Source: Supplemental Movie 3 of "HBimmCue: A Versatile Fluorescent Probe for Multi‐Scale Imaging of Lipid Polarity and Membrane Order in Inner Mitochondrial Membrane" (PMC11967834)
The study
The authors introduce HBimmCue, a near-infrared dye (excitation 660 nm, emission 678 nm) designed to target the inner mitochondrial membrane, and test it with several kinds of microscopy in cell lines, neurons, oocytes and embryos.

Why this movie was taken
It tests the dye in time-lapse super-resolution imaging of living cells. COS-7 cells carry HBimmCue; the cell-line protocol is 500 nM for 15 min, and no drug treatment is mentioned for this movie. Images are from structured illumination microscopy (SIM) with a 100x oil objective; the methods state that SIM images were deconvolved. The purple-to-yellow colours appear to show dye brightness, not fluorescence lifetime. The file has at least two clips: an opening single field (counter in frames, scale bar 1 µm) and a later field (scale bar 1 µm) with a yellow box enlarged at right (scale bar 500 nm). The later field and its enlargement carry separate clocks with no unit printed; the frame interval is not given.

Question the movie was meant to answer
What detail can be seen inside labelled mitochondria in living cells, and how do their shape and arrangement change over time, if at all?

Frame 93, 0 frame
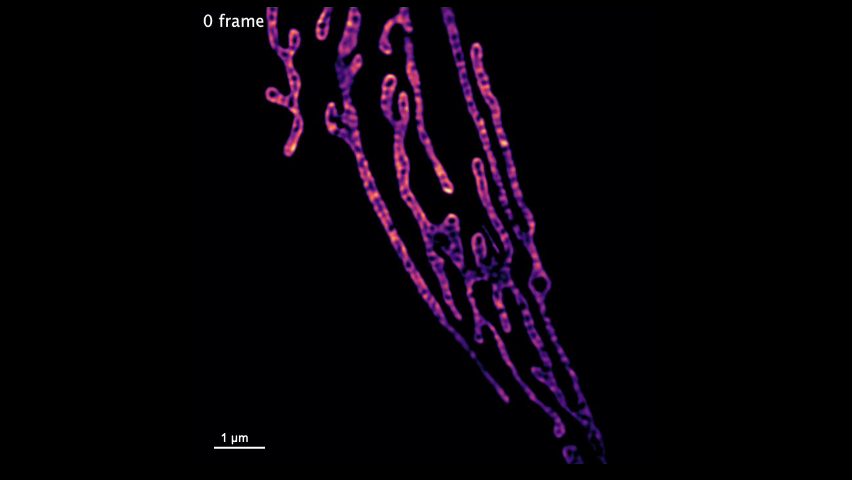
COS-7 cells keep their mitochondria as tubules that branch, fuse and divide, and that are moved and held along the cytoskeleton, mainly microtubules. Each has a smooth outer membrane around an inner one, which lines the tubule as the inner boundary membrane and folds inward as cristae, where respiratory complexes and ATP synthase sit. HBimmCue is designed to enter that inner membrane, so the movie asks whether the folds can be followed in a living cell as the organelles move and remodel.

At the start the network is elongated rather than fragmented: long tubules run side by side and converge toward one end, probably following microtubule tracks. Many show labelled rims joined by cross-bands around small dark compartments, a ladder pattern that fits boundary membrane, cristae and unlabelled matrix, although deconvolution can sharpen such beading. Short side branches and a junction where several tubules meet suggest a connected network, but one frame cannot separate fusion from close contact. One tubule opens into a ring about 0.4 µm across with an empty centre, perhaps a local swelling lacking cristae or a small loop of the tubule. The thinner tubules at the converging end are dimmer, through less labelled membrane or a different focal depth.

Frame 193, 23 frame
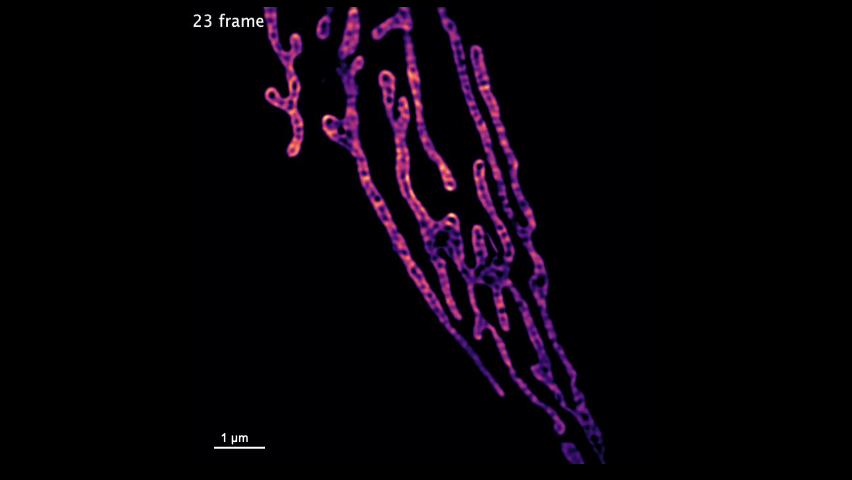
The mitochondria keep their overall layout while remodelling locally. The long tubules hold their course and most tips stay within a few tenths of a micrometre, as expected if the cytoskeleton anchors them, and I see no clear division. Change is concentrated at side branches and wide spots. The hooked branch on the leftmost long tubule, already tied to its parent by a faint strand at the start, keeps its shape for about six frames, then curls over and folds down around clock 7-12, leaving a compact triangular lobe with dark compartments that persists. This could be a loop closing by fusion, but membranes pressed together would look the same without a matrix-mixing test. Near the upper edge, another curled branch straightens and swings outward. A short free tubule at the central junction throws out a thin pointed tip of nearly 0.5 µm at clock 10, and again around clock 16-17, and retracts it each time. In other COS-7 cells, the motor KIF5B pulls such thin tubules along microtubules (PMC7478960), though no motor is labelled here.

The ring's dark centre holds at about 0.06 µm² until clock 11, then shrinks to about 0.04 µm² by clock 22 as its outline becomes irregular. A deflating swelling or a loop tightening or tilting out of focus would both fit. Cross-bands also shift along otherwise stable tubules, perhaps cristae moving, though frame-to-frame reconstruction noise prevents tracking individual folds.

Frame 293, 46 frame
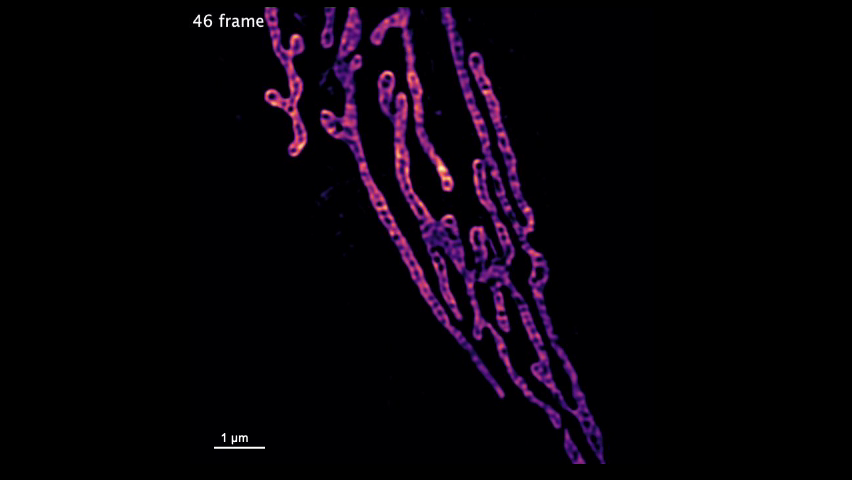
The mitochondria continue slow local remodelling on a fixed layout: the long tubules keep their paths, which supports anchoring. The main change is at the wide bulge on the central tubule. It keeps a dark centre until about clock 30-34, then dim HBimmCue signal fills it step by step, and by about clock 44 little of the dark space is left. Inner membrane may have folded into an empty matrix pocket, or the swelling may have flattened or tilted so that its top or bottom membrane is in focus. The neighbouring junction also becomes more compact.

At the converging end, a blunt mitochondrion draws out a narrow tip from about clock 40 that advances about 0.3 µm toward the rounded end of a neighbour without joining it, probably pulled along a microtubule. The free end of another tubule stays bright behind a dark terminal compartment, gaining only about a tenth relative to the rest of the network. Closely stacked cristae could do this, as could a dye response to the local lipid environment. On the right, a tubule end is rounded beside only a thin, dim link to the next segment, and the short tubules below the bulge and junction look less firmly joined. Early fission is possible, but links leaving focus would look alike.

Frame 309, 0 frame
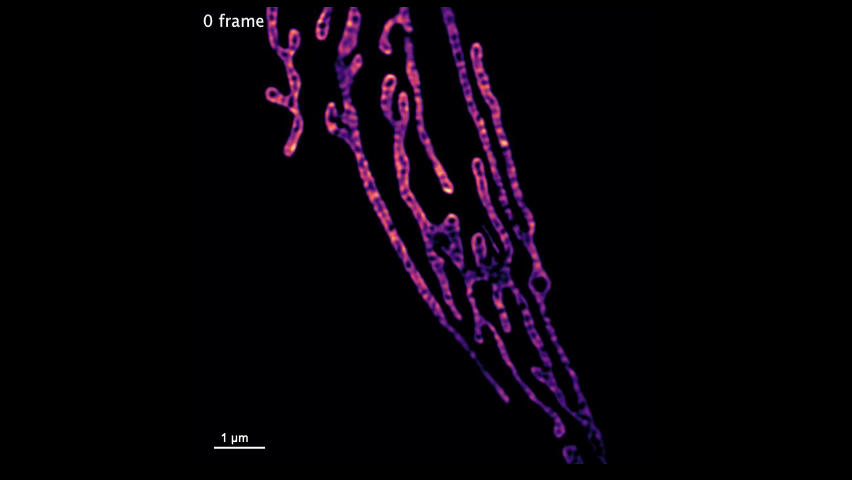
The mitochondria hold most of their remodelled shapes through the last few frames (clock 46-49). At the converging end, the drawn-out tip meets its neighbour's rounded end through a faint bridge at clock 47, but a gap is back at 48-49, so this was a brief touch rather than a lasting fusion. The clip then restarts at 0, so the reopened ring and hook are the starting state again, not a biological reversal. The triangular lobe and the dim-filled bulge persist to clock 49, so they are lasting states rather than flicker.

Setting end against start shows the net change. The long tubules follow nearly the same paths, while the hook has become a lobe and the ring a narrower, irregular bulge whose dark centre has halved, from about 0.06 to 0.03 µm². The short tubule below the central bulge begins continuous with it and ends with its own rounded tip beside it, strengthening the case for separation, though a link out of focus is still possible. Several tubules also finish slightly wider, with larger dark compartments between HBimmCue cross-bands. Mild matrix swelling or spreading cristae could explain this, perhaps from light stress, but focus drift or noisier reconstruction could look similar.

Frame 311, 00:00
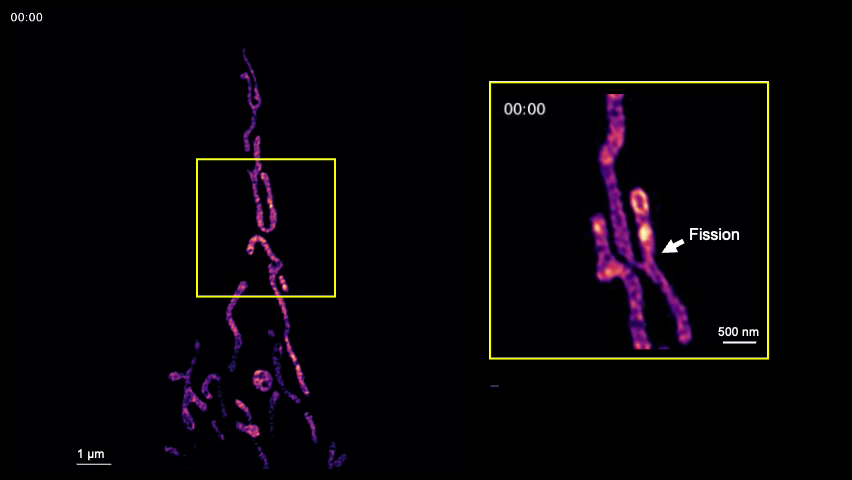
This is a different field, so it continues nothing from the first clip. Here the mitochondria are more broken up: short rods, curled tubules and a roughly 0.5 µm rounded body with HBimmCue-labelled membrane inside lie at the wide end, and a chain of slender tubules leads away, probably along microtubules. Rounding could reflect local stress or a tubule seen end-on.

The enlarged mitochondria are still joined where the authors mark "Fission". The right-hand tubule is unbroken from its looped tip to its lower end, and a thin, dim bridge links it to the long central tubule. No division has occurred yet. In other work, ER and actin narrow such sites and DRP1 completes the cut, but none is labelled here. The bright patch above the junction may be packed cristae.

In the boxed area, the long tubule instead makes a hairpin above a separate hook. The enlargement therefore probably shows another moment, despite its matching clock reading.

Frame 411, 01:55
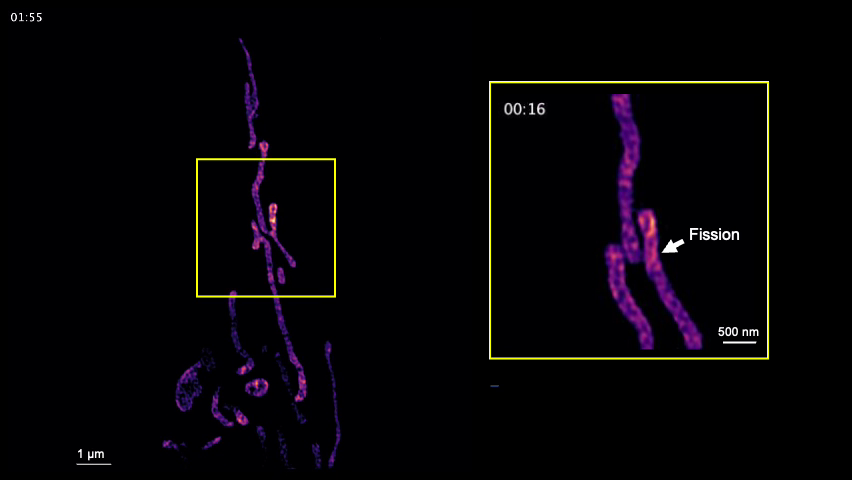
The hairpin mitochondrion turns into a branched one, and the enlargement shows it dividing at the former bend. In the full field, the bend settles against the crown of the hook below by about 00:20. At 00:25 the bend puts out a short spur, and at 00:30 the hook's crown grows a tip of its own, pointing the opposite way. The hairpin's spur stays short until about 01:30, then stretches into a thin arm nearly 1 µm long by 01:50. Motors pulling membrane along crossing microtubules would produce this; in other COS-7 cells such thin tubules arise mostly at ER contacts and are drawn out by KIF5B (PMC7478960). The hook appears to be a neighbour in contact rather than fused.

By 01:55 the field closely resembles the enlargement's opening, so the enlargement runs ahead of the field. In it, the former bend thins by about 00:05, and from 00:08 to 00:14 only a faint, flickering link remains. By 00:15 the central strand ends in a free, blunt tip, while the other strand stays joined to its arm, which has thickened again. Separate ends favour fission over focus loss. Tension may have helped; DRP1 probably made the cut.

At the wide end, a forked mitochondrion draws its two arms together from about 01:30 while the shorter arm spreads, until by 01:50 they enclose dark compartments. That fits folding and closing of the fork better than simple swelling.

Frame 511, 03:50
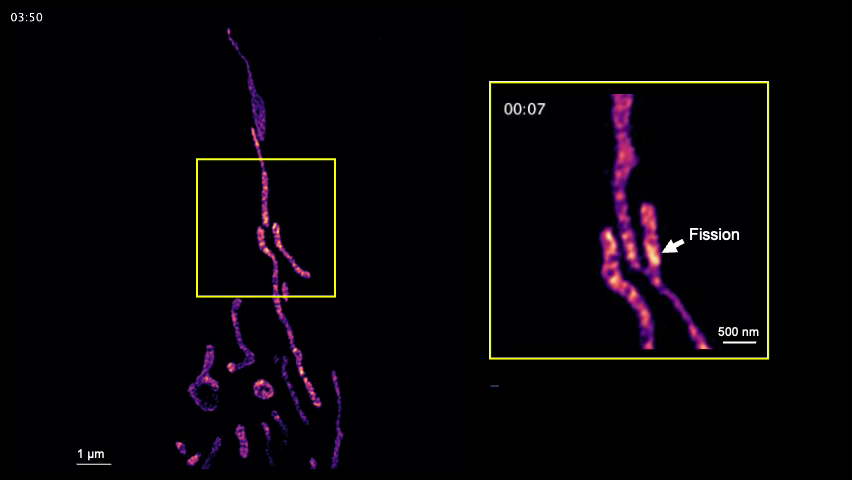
The divided mitochondrion completes its separation, and the daughters move apart. The enlargement proves to be the field's own images from 02:15 onward, one field step of 5 for each tick of its clock, so the two panels show one event rather than two. On the field's clock, the bend thins by about 02:40, its link is faint from 02:55, and the clear break falls between 03:25 and 03:30. The central strand's blunt tip then withdraws by about half a micrometre while the other daughter's rounded tip slides the opposite way by about 0.3 µm. The ends still lie side by side at 03:35, but a gap of about 0.15-0.2 µm is open by 03:50. The opposed movement strengthens the case for real fission and fits released tension or motors pulling the daughters apart. HBimmCue outlines both ends, so inner membrane appears to have resealed. The neighbouring hook stays close but separate. The enlargement's restart is the pre-division state replayed, not re-fusion.

At the wide end, the closed fork becomes a ring with a dark centre and a short tubular tail by about 02:35, and keeps that form. Its history suggests a loop made from two arms, although in uncoupled cells apparent rings were mostly indented spheroids (PMC5762872). A second forked mitochondrion, far from the wide end, does something similar: its free side arm shortens and merges into the stem around 02:20-02:40, leaving a dim spindle.

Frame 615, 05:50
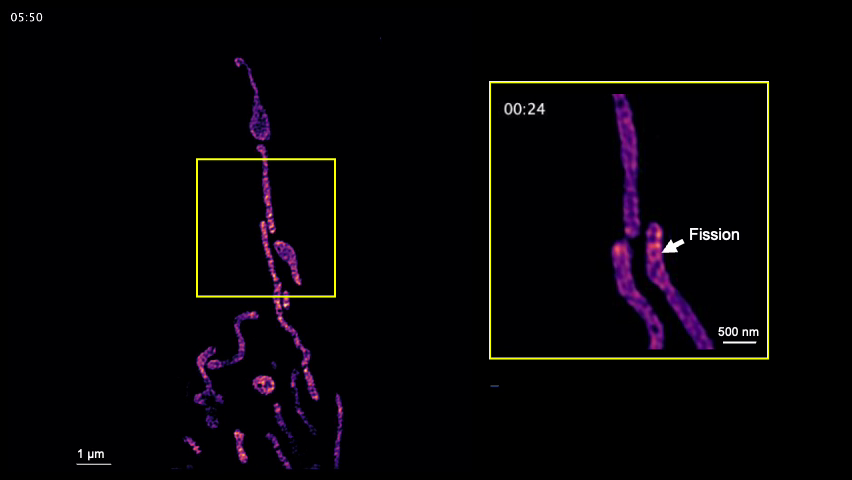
The separated daughters now remodel independently, with no re-fusion between them. In the full field, the arm-bearing daughter slides away from the division site and shortens from about 1.8 to 1.4-1.5 µm. It broadens at about 04:45, is slender again with a stretched tail at 05:05, and then settles into a teardrop with a wide, dim-centred head from about 05:15 to 05:50. Lost tension could let membrane and matrix gather there; swelling is another possibility. The neighbouring hook straightens, and its tip slides up beside the central strand's blunt end by about 04:35 and overlaps it, close enough for contact but without visible joining.

The distant spindle rounds into a bulb with dark compartments as its thin tail withdraws by nearly 1 µm, probably through recoil or motor-driven movement. The central strand's facing end, which first lay against the bulb, also retracts, leaving a gap.

At the wide end, the ring is pulled into a triangle by about 04:15 and collapses between 04:30 and 04:40 into a compact, branched form, so it was not stable. A nearby tubule bends and reaches the former ring's tail, where contact or fusion is possible.

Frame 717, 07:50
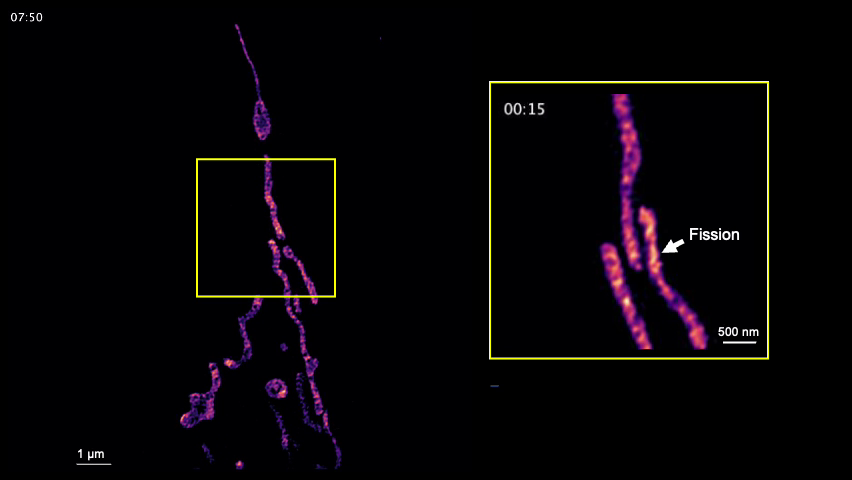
The daughters stay separate, and their shapes prove reversible. In the full field, the teardrop daughter keeps its wide head to about 06:30, loses it by about 06:50 and re-elongates to a slender rod of about 1.7 µm, so lasting swelling or fixed recoil now looks less likely. By 07:40-07:50 its tip is a small round head on a narrow neck, a constriction that has not yet gone further. The central strand's lower end briefly broadens and raises a short side bud around 07:05. The distant bulb also re-extends its thin tail by about 1 µm, mostly after 07:10, while the bulb narrows; motors probably pulled the tip along a microtubule. The central strand's upper end retracts further from it.

The hook slides back alongside the central strand until they sit nearly tip to tip, unjoined. At the wide end, the collapsed ring reopens by about 06:15 around a dark centre with a tail at each end, and is compact but still dark-centred by 07:50, so collapse there was not final. The tubule that had reached its tail finishes with a gap there, favouring temporary contact, though fusion followed by fission is possible. Another tubule comes to lie end to end with the hook's far end, perhaps fusing.

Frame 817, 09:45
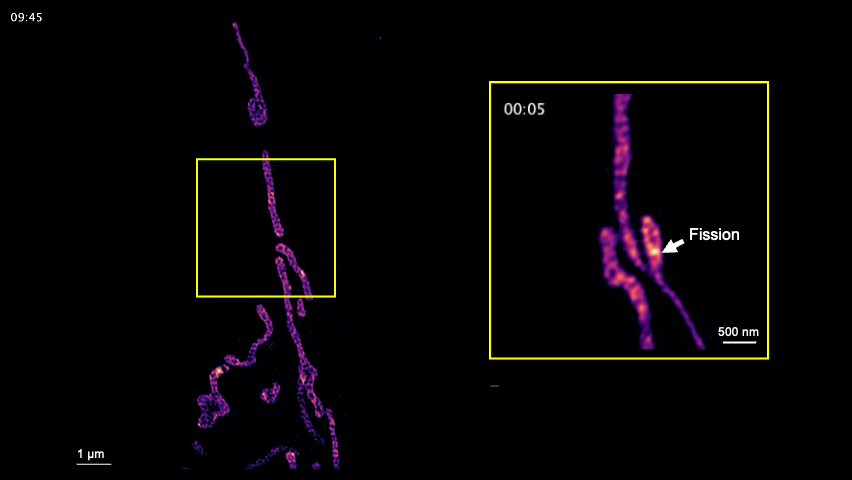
The separated daughters stay unfused even as motion brings them face to face again. In the full field, the narrow neck on the arm-bearing daughter fills out again soon after 08:00 without dividing. The central strand and hook then draw apart, leaving about half a micrometre between their ends by 08:40. Between about 09:20 and 09:45 the arm-bearing daughter's tip takes the hook's place below the central strand's blunt end, leaving a gap of about 0.2 µm. Proximity alone is evidently not enough; in other cells, fusion needs mitofusins to tether the outer membranes and OPA1 to join the inner ones.

At the wide end, the tubule that had pulled away closes its gap with the former ring's tail by about 09:05 and stays apposed, so repeated contact or fusion is possible. The tubule lying against the hook's far end withdraws by about 08:25, so that contact was not a stable fusion either. A separate rounded body keeps its dark centre until about 08:45, then opens into a curl and becomes compact and irregular, again showing that ring shapes are transient.

The replayed enlargement shows that the central strand also narrows above the eventual break at 00:02-00:05, yet is wide there by 00:15. Together with the recovered neck, this shows that narrowing need not end in division, perhaps because the cutting machinery did not assemble or tension eased.

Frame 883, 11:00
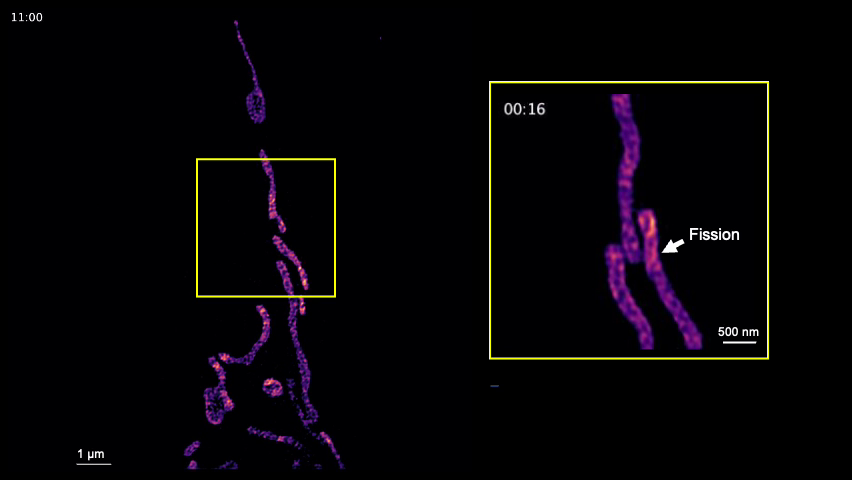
The daughters make brief end-to-end contact in the full field, without a lasting reunion. The arm-bearing daughter's tip first broadens and curls sideways over the neighbouring hook into a cane shape (about 10:05-10:45), then straightens. At 10:50-10:55 the central strand's kinked lower end meets it and the two look almost continuous, but by 11:00 a narrow gap of about 0.1 µm separates them again. A glancing touch is the simplest reading; a transient "kiss-and-run" fusion, known from other cells (PMC3359327), would need a matrix-mixing test. At 11:00 the strand's last segment is offset and held only by a narrow link, perhaps a new constriction, but the clip ends there.

At the wide end, the compact rounded body regains a round outline with dark compartments from about 09:55 and keeps it, so these mitochondria can apparently alternate between the two forms; a tilting loop would look similar.

The replayed enlargement shows the strand's tapered tip still reaching the other daughter at 00:14. The thin arm has already thickened by then, from about half to two-thirds of its later width, probably as membrane and matrix spread into it. Pulling along the arm had therefore probably eased before the cut, weakening tension as its immediate trigger and leaving DRP1-type constriction more likely. The strand's side bump flattens at about the same time as the break.

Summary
COS-7 mitochondria are tubules moved and held mainly by microtubules and reshaped by fusion, fission and inner-membrane folding. In the first field (frames 0–49), the long tubules kept their courses, while a hook folded into a compact lobe, a ring's dark centre halved and a wide bulge's centre gradually filled with dim HBimmCue signal. Thin tips shot out and retracted, one touching a neighbour at frame 47. A short tubule probably separated from its neighbour.

The second field was more broken up and mobile. A hairpin settled against a separate hook, put out a spur from its bend at 00:25 and stretched it into a thin arm by 01:50. The enlargement replays the same images from 02:15 to 04:20, so both panels show one event: the bend thinned, its link faded from 02:55, and it broke at 03:25–03:30 (enlargement 00:14–00:15). The ends then moved apart. The arm-bearing daughter became a teardrop by about 05:15, re-elongated by 06:50, and briefly met the central strand at 10:50–10:55 without lasting reunion. Two forked mitochondria closed their arms into a ring and a spindle, which later changed shape again. DRP1 probably made the cut, but no division protein was labelled.

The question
The movie answers this partly. HBimmCue resolves labelled rims and cross-bands around dark compartments, clearest in first-clip frame 0 and the enlargement. These fit boundary membrane, cristae and matrix, but deconvolution can sharpen beading, and individual cristae cannot be followed reliably between frames.

Changes in shape and arrangement are answered more clearly. The first clip shows local remodelling on a fixed layout (frames 0–49). The second shows one convincing fission (03:25–03:50), followed by movement and reversible shape change through 11:00. Fusion remains unproven. The field's clock steps by 5 and rolls over at 60, which would fit one image every 5 s, and the enlargement's clock counts those images; no unit is printed, and the first clip's interval is unknown, so rates stay tentative.

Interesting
First, the thin arm thickened before the clear break, while narrowings on the central strand (02:25–02:40) and on the arm-bearing daughter (07:40–07:50) recovered. Constriction may therefore need local machinery to end in division, and pulling alone may not suffice. My confidence is low to moderate. Imaging DRP1, ER and microtubules together, with DRP1 inhibition, would test this.

Second, rings, bulbs and the teardrop formed and reversed within minutes, if the clock reads minutes and seconds. The ring and spindle grew from forks whose arms came together, so folding or self-fusion looks likelier than swelling alone; light stress remains possible. In the authors' FCCP movie, HBimmCue stays in mitochondria that lose TMRM, so steady labelling here does not show that membrane potential was intact. I am fairly sure shapes changed, but less sure of their three-dimensional form, since apparent rings can be indented spheroids (PMC5762872). Volumetric SIM at several light doses, with a membrane-potential dye, would help.

Third, the daughters came close repeatedly without lasting fusion, perhaps because mitofusin or OPA1 activity was low. Transient fusion near 10:50 remains possible, so confidence is low. Photoactivated matrix GFP in one daughter would reveal mixing, and labelled mitofusin could show tethering.

